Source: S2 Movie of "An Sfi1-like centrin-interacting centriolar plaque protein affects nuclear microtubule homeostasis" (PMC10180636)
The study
The authors study PfSlp, a protein of the centriolar plaque (the centrosome of Plasmodium falciparum), in parasites growing inside human red blood cells. In an engineered line, adding glucosamine (GlcN) lowers PfSlp; they then follow microtubules and nuclear division.

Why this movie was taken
It is a control. The parasite is 3D7 wild type, without the glucosamine-sensitive tag, given 3.5 mM GlcN 24 h before imaging, to show any effect of GlcN itself. Magenta is SPY555-Tubulin, a live dye for microtubules; grey is transmitted light. Left panel: magenta alone; right panel: magenta over transmitted light. Airyscan confocal, maximum projections of z-stacks (about 6 µm deep, 0.35 µm steps). One frame every 10 min; printed clock 0 to 960 min. Each panel is stated to be 10 x 10 µm; no scale bar.

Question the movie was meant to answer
In a wild-type parasite kept in glucosamine, how does the microtubule signal change in shape, number and position over time, and when?

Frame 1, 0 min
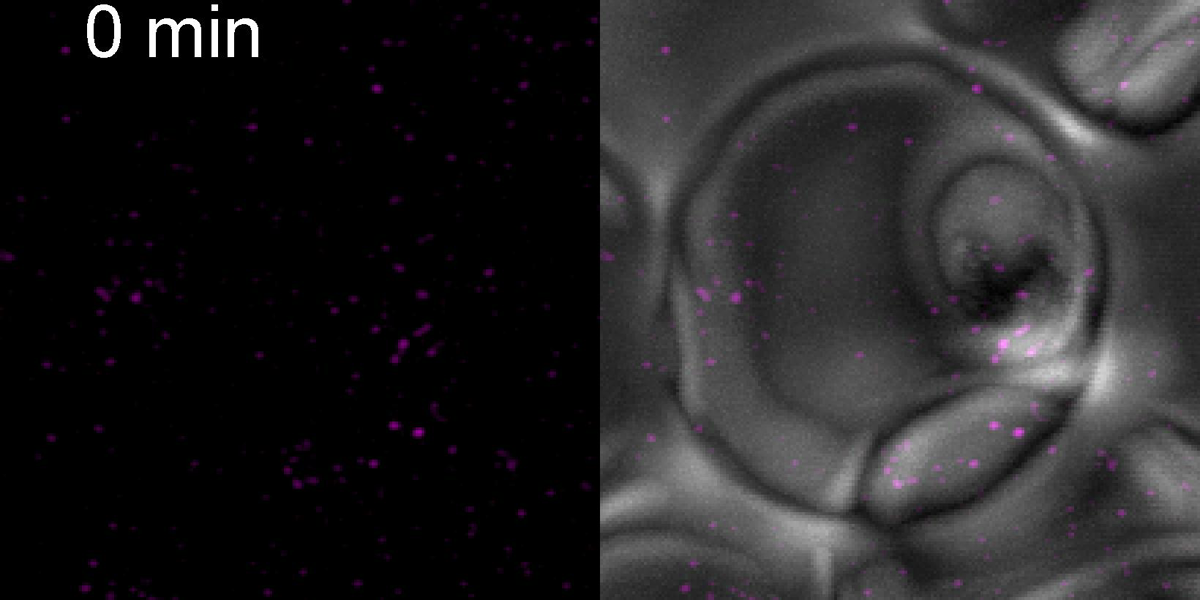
A single malaria parasite sits off-centre inside a human red blood cell, within the vacuole it lives in, and appears to be a growing trophozoite that has not begun dividing its nucleus. The dark mass in its body is most likely hemozoin, the crystalline waste of haemoglobin digestion, which means it has already fed for many hours.

*P. falciparum* multiplies by schizogony: several rounds of nuclear division in a shared cytoplasm, then one segmentation into daughter merozoites. The nuclear envelope stays intact, and microtubules grow inside the nucleus from the centriolar plaque, a centrosome without centrioles. From other work, the first array is a hemispindle, followed by a compact mitotic spindle that elongates to separate the chromosomes. Nuclei then divide out of step with one another.

This parasite has wild-type PfSlp with no glucosamine-sensitive tag, so the movie tests whether 24 h of glucosamine alone disturbs that sequence.

For now, SPY555-Tubulin reveals no clear microtubule array. Its faint specks also lie over host cytoplasm, neighbouring cells and open medium, so most are probably background. The few brighter ones beside the pigment could be an early nucleation site, but a neighbouring cell has similar specks, so this frame cannot settle it.

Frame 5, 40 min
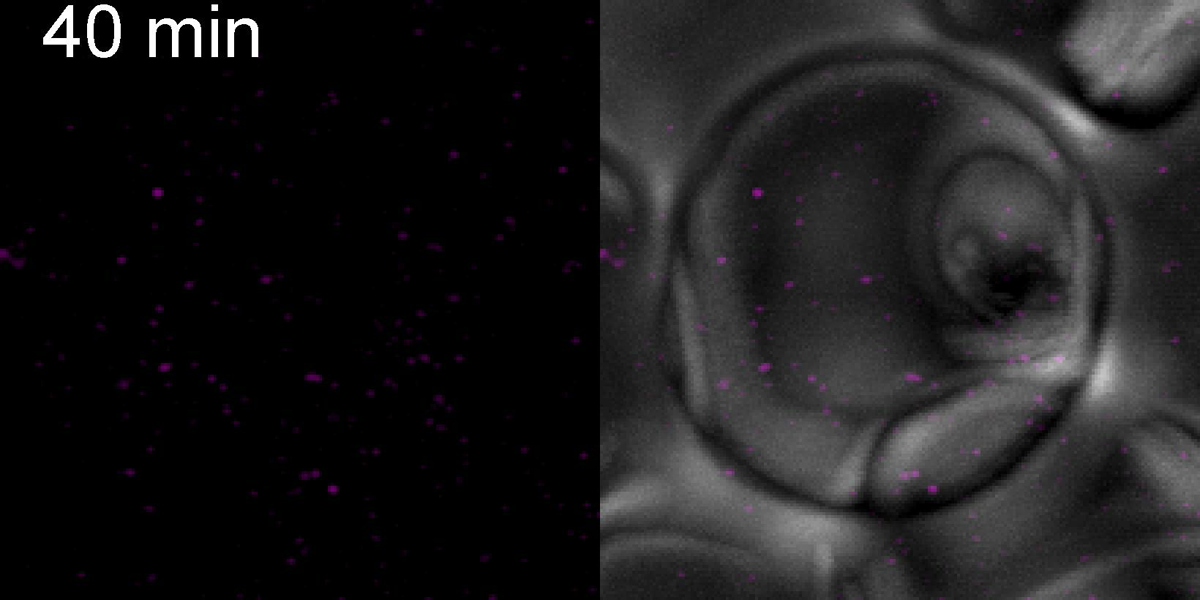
The parasite is still in its growth phase and has not built a lasting microtubule array. Its outline and place in the host cell barely change over 40 min. The hemozoin mass changes shape and position from frame to frame, probably because crystals tumble inside the fluid-filled digestive vacuole, as seen in other living parasites. That suggests a metabolically active cell.

SPY555-Tubulin shows a small cluster beside the pigment at 10 min and a short, brighter streak there at 30 min, but neither is present at 20 or 40 min. A similar streak appears over host cytoplasm at 30 min, so these are most likely background. A brief, failed nucleation is possible, but hemispindles in other work last for hours and should survive several frames.

The brighter specks beside the pigment at 0 min have also gone, which weakens the earlier idea that they marked a nucleation site. Nothing here yet tests glucosamine's effect on mitosis.

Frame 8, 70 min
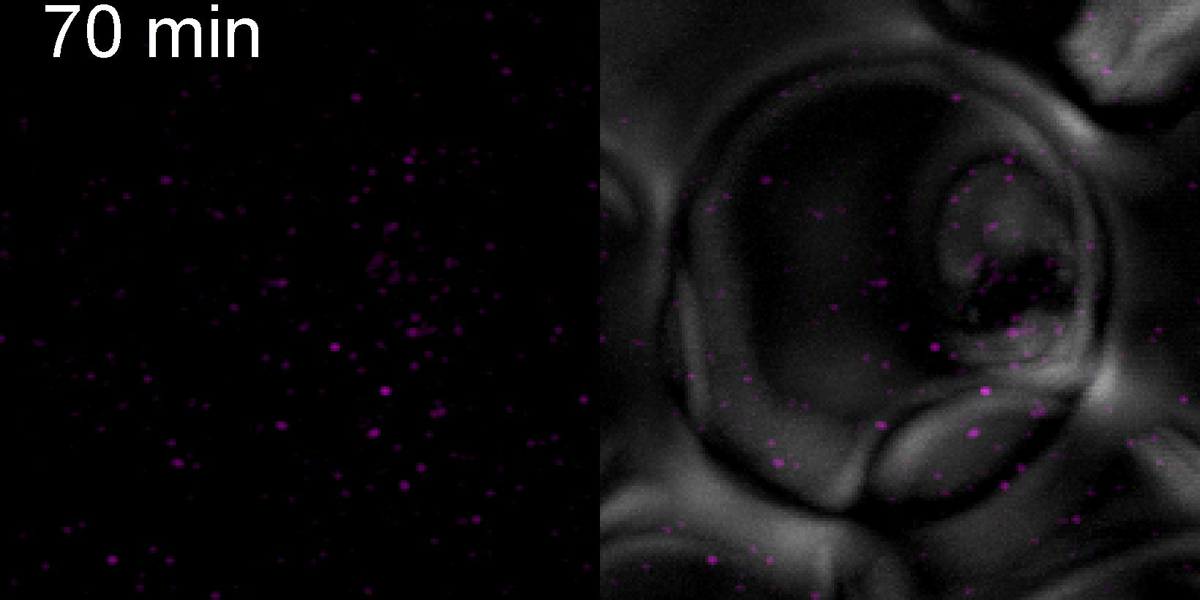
The parasite still has no lasting microtubule array, so it has probably not entered its first nuclear division. It keeps its size and place in the host cell while the hemozoin goes on rearranging, from a compact clump at 40 min to a more spread, ragged mass at 70 min. This fits crystals still moving in the digestive vacuole of a living cell.

SPY555-Tubulin gives two brighter spots beside the pigment at 60 min, but both are gone ten minutes later, and an equally bright spot lies outside the host cell in the same frame. They therefore do not show nucleation at a centriolar plaque.

The faint specks give nearly twice as much signal over the parasite as over host cytoplasm at 50 and 60 min, and more than three times as much at 70 min. Red cells have little tubulin of their own, so this could be weak dye binding to parasite tubulin or very short microtubules. The excess is uneven, and absent at 40 min, so flicker is not excluded; a real array should persist and brighten in one place.

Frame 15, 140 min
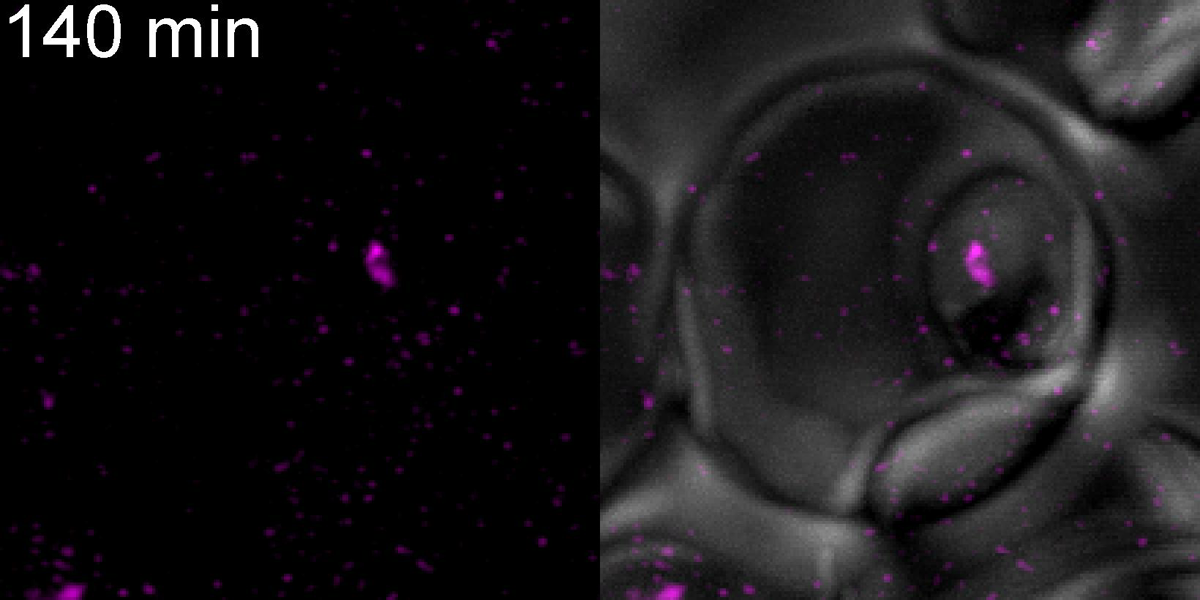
The parasite has probably assembled its first intranuclear microtubule array, most likely the hemispindle of the first division. At 140 min SPY555-Tubulin labels a single compact, slightly elongated body beside the hemozoin, about 0.8 µm long and far brighter than any earlier speck inside the cell. The nucleus is unlabelled, so its nuclear location is inferred.

The array may not be wholly new. A weaker focus lies within about half a micrometre of this site at 80, 100, 110 and 130 min, largest at 100 and 110 min, though at 120 min only scattered specks are left. Such recurrence in one place fits early, unstable nucleation at the centriolar plaque better than random background, but does not prove it.

One caution is that a bright patch also appears over a neighbouring cell at 140 min, and the parasite's outline looks sharper. A focus shift could therefore have revealed an array that was already there, and the neighbour may hold its own parasite. Persistence will decide. If it lasts, glucosamine has not prevented a wild-type parasite from polymerizing microtubules; spindle function is still untested.

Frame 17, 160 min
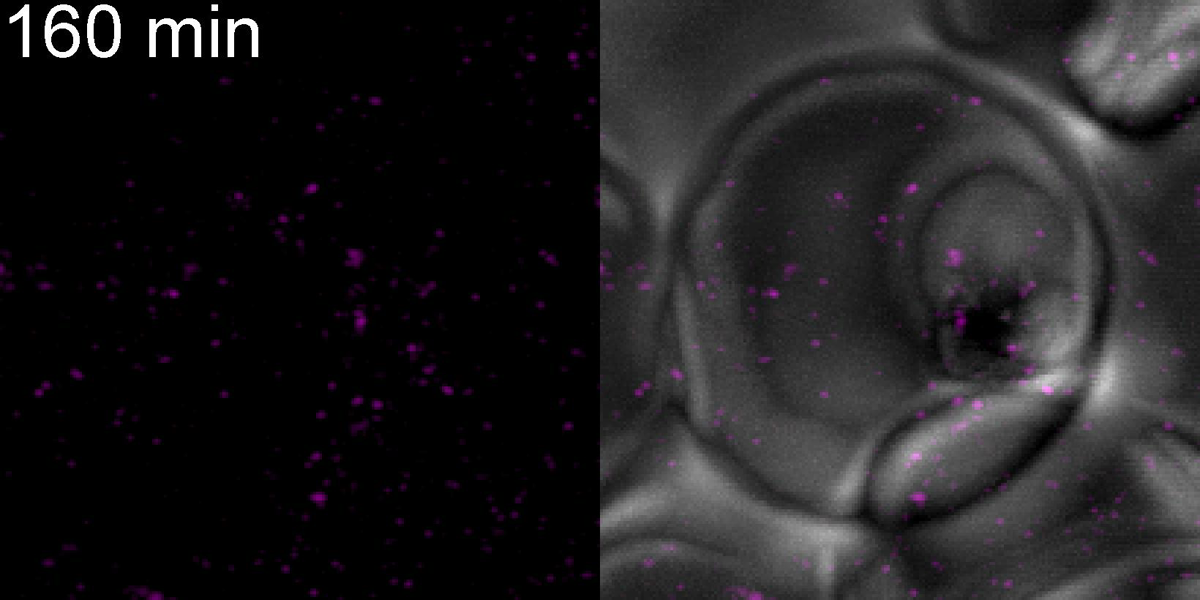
The parasite's first microtubule array does not hold its compact form, so "first hemispindle assembled" at 140 min was too firm. At 150 min SPY555-Tubulin shows several thin, faint, curved strands spread over about 1.5 µm beside the hemozoin, where the single body had been. By 160 min the strands are gone, leaving a small spot near the original site and another at the pigment's edge, neither clearly above background.

The strands look more like real microtubules than earlier specks because they form a connected pattern confined to the parasite. They may be a few microtubules fanning from one centriolar plaque, as in hemispindles elsewhere, with the array loosening or turning and then shortening. No separation into two poles is visible, so this is not evidence of division.

The bright patch over the neighbouring cell also fades, so a focus or detection change could account for part of the loss. Glucosamine's effect remains undecided.

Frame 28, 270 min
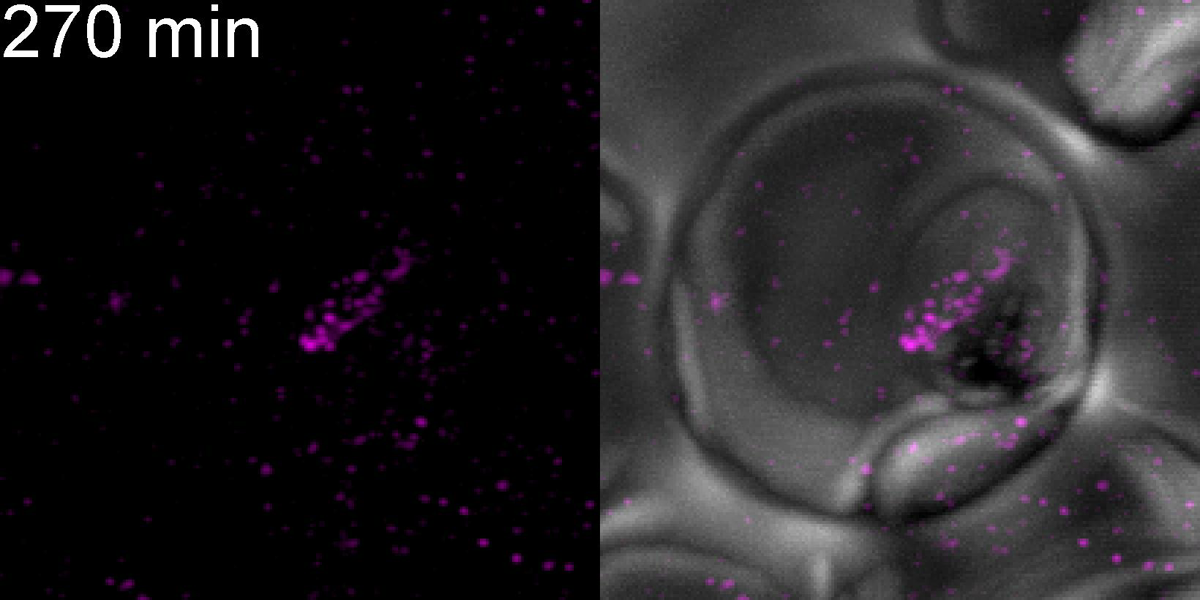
The parasite now keeps a microtubule array, most likely the hemispindle before its first nuclear division. The array is missing only briefly at 160 min: by 170 min SPY555-Tubulin again marks a loose cluster about 1.2 µm across beside the hemozoin. From 180 min it usually shows a bright focus with a fainter tail leading away, unlike background specks, although at 190 min it is split into separate clumps. That polarity fits microtubules fanning from one centriolar plaque into the nucleus, although neither is labelled.

The array keeps remodelling. Its tail reaches about 1.6 µm at 230 min, the array looks more compact at 250 min, and it extends again as a straight tail at 260 min. By 270 min it spans about 2.3 µm as a beaded, oblique bundle, still brighter at one end. Microtubules growing and shrinking, or the nucleus turning relative to the imaging plane, could each explain this. In live imaging elsewhere, hemispindles before the first division are similarly dynamic (PMC8473725). The array has not separated into two lasting bodies, so elongation is not yet evidence of division.

The compact body at 140 min was therefore probably an early form of this array. Glucosamine has not prevented microtubule assembly here; spindle function remains untested.

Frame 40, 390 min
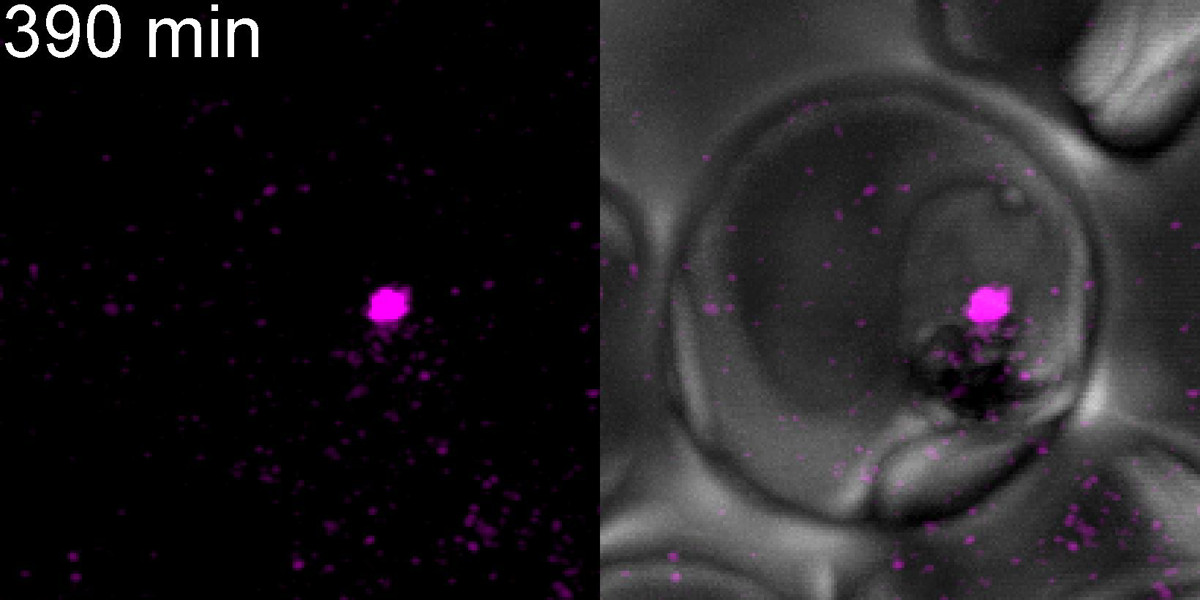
The parasite has most likely replaced its hemispindle with a compact mitotic spindle, committing its nucleus to a first division. The hemispindle first gathers into a clump at 280 min, then reaches its longest, with beaded microtubules spanning about 3 µm at 290 and 300 min. By 310 min it has dwindled to a few short strands. Within the next ten minutes SPY555-Tubulin gathers into a single body beside the hemozoin at 320 min, which grows and brightens by 350 min and persists to 390 min at about 0.6 to 0.7 µm across.

The long microtubules probably depolymerized, and their tubulin was rebuilt into short microtubules close to the centriolar plaques. In other work this switch coincides with the onset of DNA replication (PMC10470535), and the compact form carries two centrin foci (PMC8473725); neither is labelled here. An end-on view of the old bundle is less likely, because the body stays compact and bright for about 70 min. Its poles cannot be resolved.

The body shifts by roughly half a micrometre but does not split, so chromosome separation has not visibly begun. Glucosamine has not blocked this hemispindle-to-spindle switch in the wild-type parasite; whether the spindle can elongate remains untested.

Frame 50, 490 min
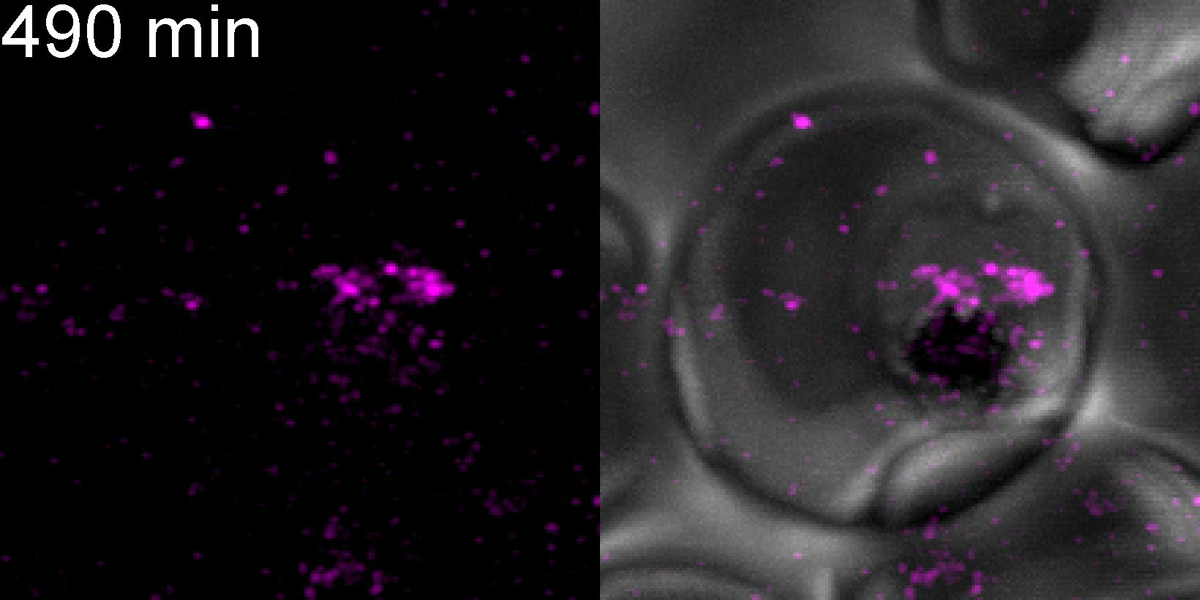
The parasite has dismantled its compact spindle and is probably passing through its first nuclear division. SPY555-Tubulin keeps labelling one dense body, about 0.7 µm across, through 450 min, so the spindle has held for about 130 min since 320 min. The change is then fast: by 460 min the body is ragged, and by 470 min a small bright focus with a faint tail remains. By 480 min it has drawn out into an oblique bar about 1.4 µm long, and at 490 min two clusters lie about 1.2 µm apart beside the hemozoin, joined by fainter signal.

The bar and then two clusters fit a spindle that is lengthening and drawing its poles apart as many of its short microtubules depolymerize. The two clusters may be the ends of that spindle or new hemispindles, one per daughter nucleus. Without a DNA marker, a single fanned-out array, as at 270 to 300 min, remains possible. Lasting, separate arrays would settle it and show that glucosamine leaves wild-type spindle elongation working.

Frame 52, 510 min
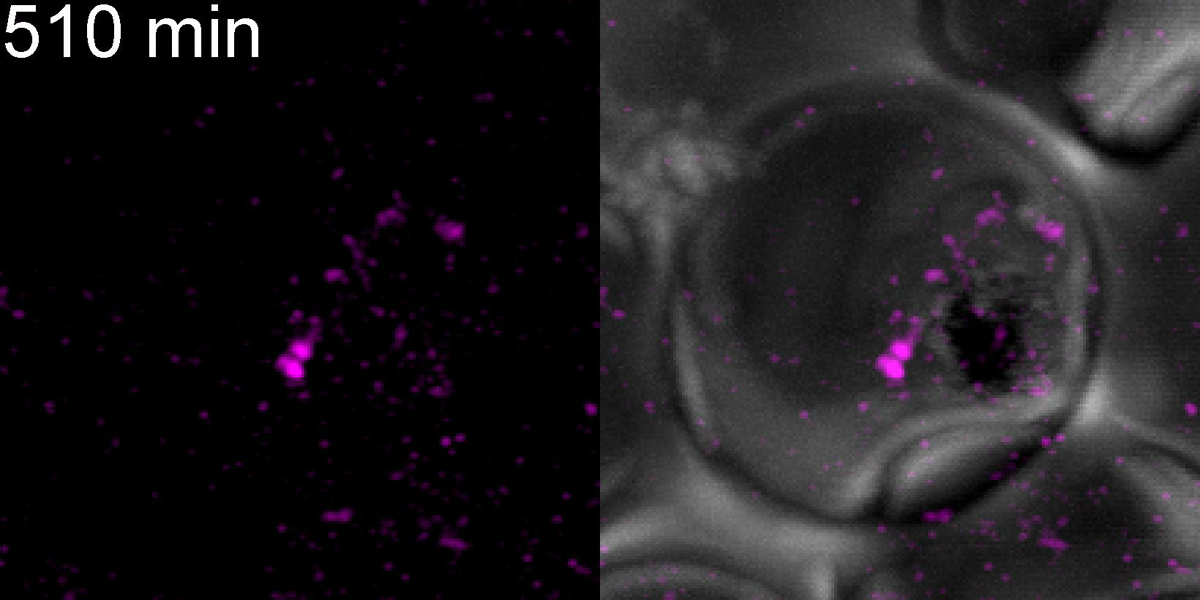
The parasite has probably now elongated its spindle, pulling the poles of its first dividing nucleus apart. At 500 min SPY555-Tubulin labels one continuous oblique bundle about 1.7 µm long, so the two clusters at 490 min were most likely parts of a single array, not separate daughter hemispindles. Ten minutes later the bundle has broken up: a bright two-lobed body lies on one side of the hemozoin, near the parasite's edge, and weaker patches lie about 3 µm away toward the opposite edge, with a faint beaded trail between.

This fits anaphase, in which sliding and growing microtubules push the poles apart, leaving a thin bridge that soon depolymerizes. The unequal ends could reflect unequal regrowth at the two centriolar plaques. A long hemispindle that has turned remains possible, as at 290 min, and only the bright end is clearly above background. Two lasting arrays would show that wild-type spindle elongation works in glucosamine.

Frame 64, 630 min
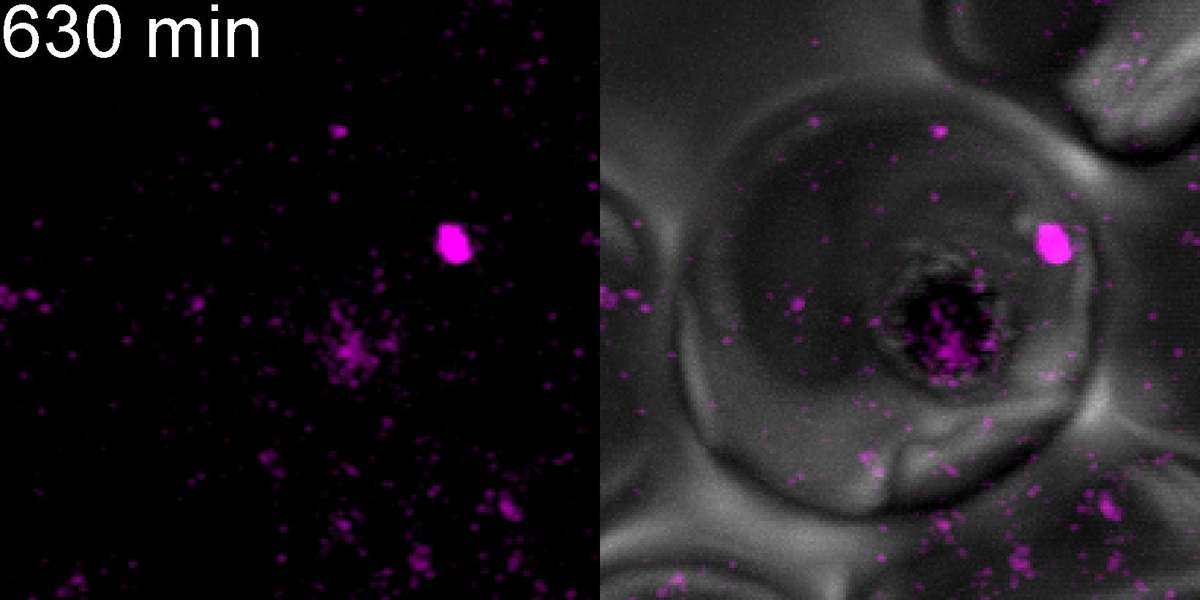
The parasite has most likely completed its first nuclear division, and one daughter nucleus now appears to be entering a second mitosis ahead of its sister. SPY555-Tubulin shows two arrays about 3 µm apart at 520 min and 3.4 µm apart at 530 min, on either side of the hemozoin, and both sites are occupied in most frames through 610 min. This makes the turned hemispindle considered at 510 min unlikely.

The array near the host-cell edge carries a tail or fan in most frames until 570 min, fitting a daughter hemispindle. It shrinks to a small focus at 590 min and is a dense, bright body by 610 min, about 0.6 µm across at 630 min, repeating the earlier hemispindle-to-spindle switch.

The sister array fluctuates: compact from 560 to 580 min, loose at the pigment's edge at 590 and 600 min, a short bar at 610 min, but only diffuse signal over the pigment at 620 and 630 min. It may be disassembling or hidden by hemozoin, whose own optical signal could contribute.

Glucosamine has therefore probably left wild-type spindle elongation working, although without a DNA marker chromosome separation remains inferred.

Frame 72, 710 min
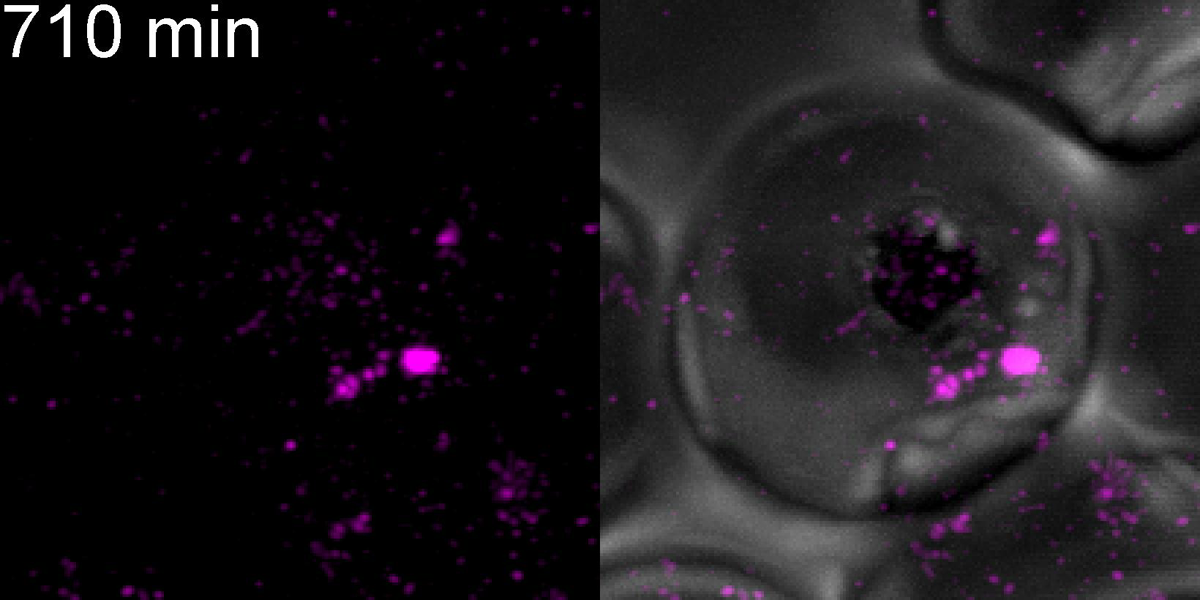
The parasite has probably taken the leading daughter nucleus through its second mitosis while the sister nucleus lags. SPY555-Tubulin keeps labelling that daughter's dense spindle near the host-cell edge until 670 min, so it has held for about 60 min since 610 min, roughly half as long as the first spindle. In other work, too, each microtubule stage lasts longest in the first division (PMC8473725). The spindle loosens into a ragged cluster at 680 min, draws out to about 1.2 µm at 690 min, and by 700 min only a beaded trail leads from its site past the pigment. This resembles the first division at 510 min and fits spindle elongation followed by rapid depolymerization.

The sister array was not lost at 630 min. It recurs beside the pigment as an irregular cluster at 660 min, becomes a compact focus at 680 min, and can be followed in every frame to the dense body at 710 min, moving no more than about half a micrometre at a time. That body is therefore most likely the sister's own spindle, not a pole of the elongated one.

A new cluster at 710 min, just over 1 µm from it, may be one daughter of the leading nucleus, or an array uncovered as the pigment moved away; only a small spot remains at the old spindle site. Three nuclei are plausible but unproven. Glucosamine has not stopped repeated spindle remodelling.

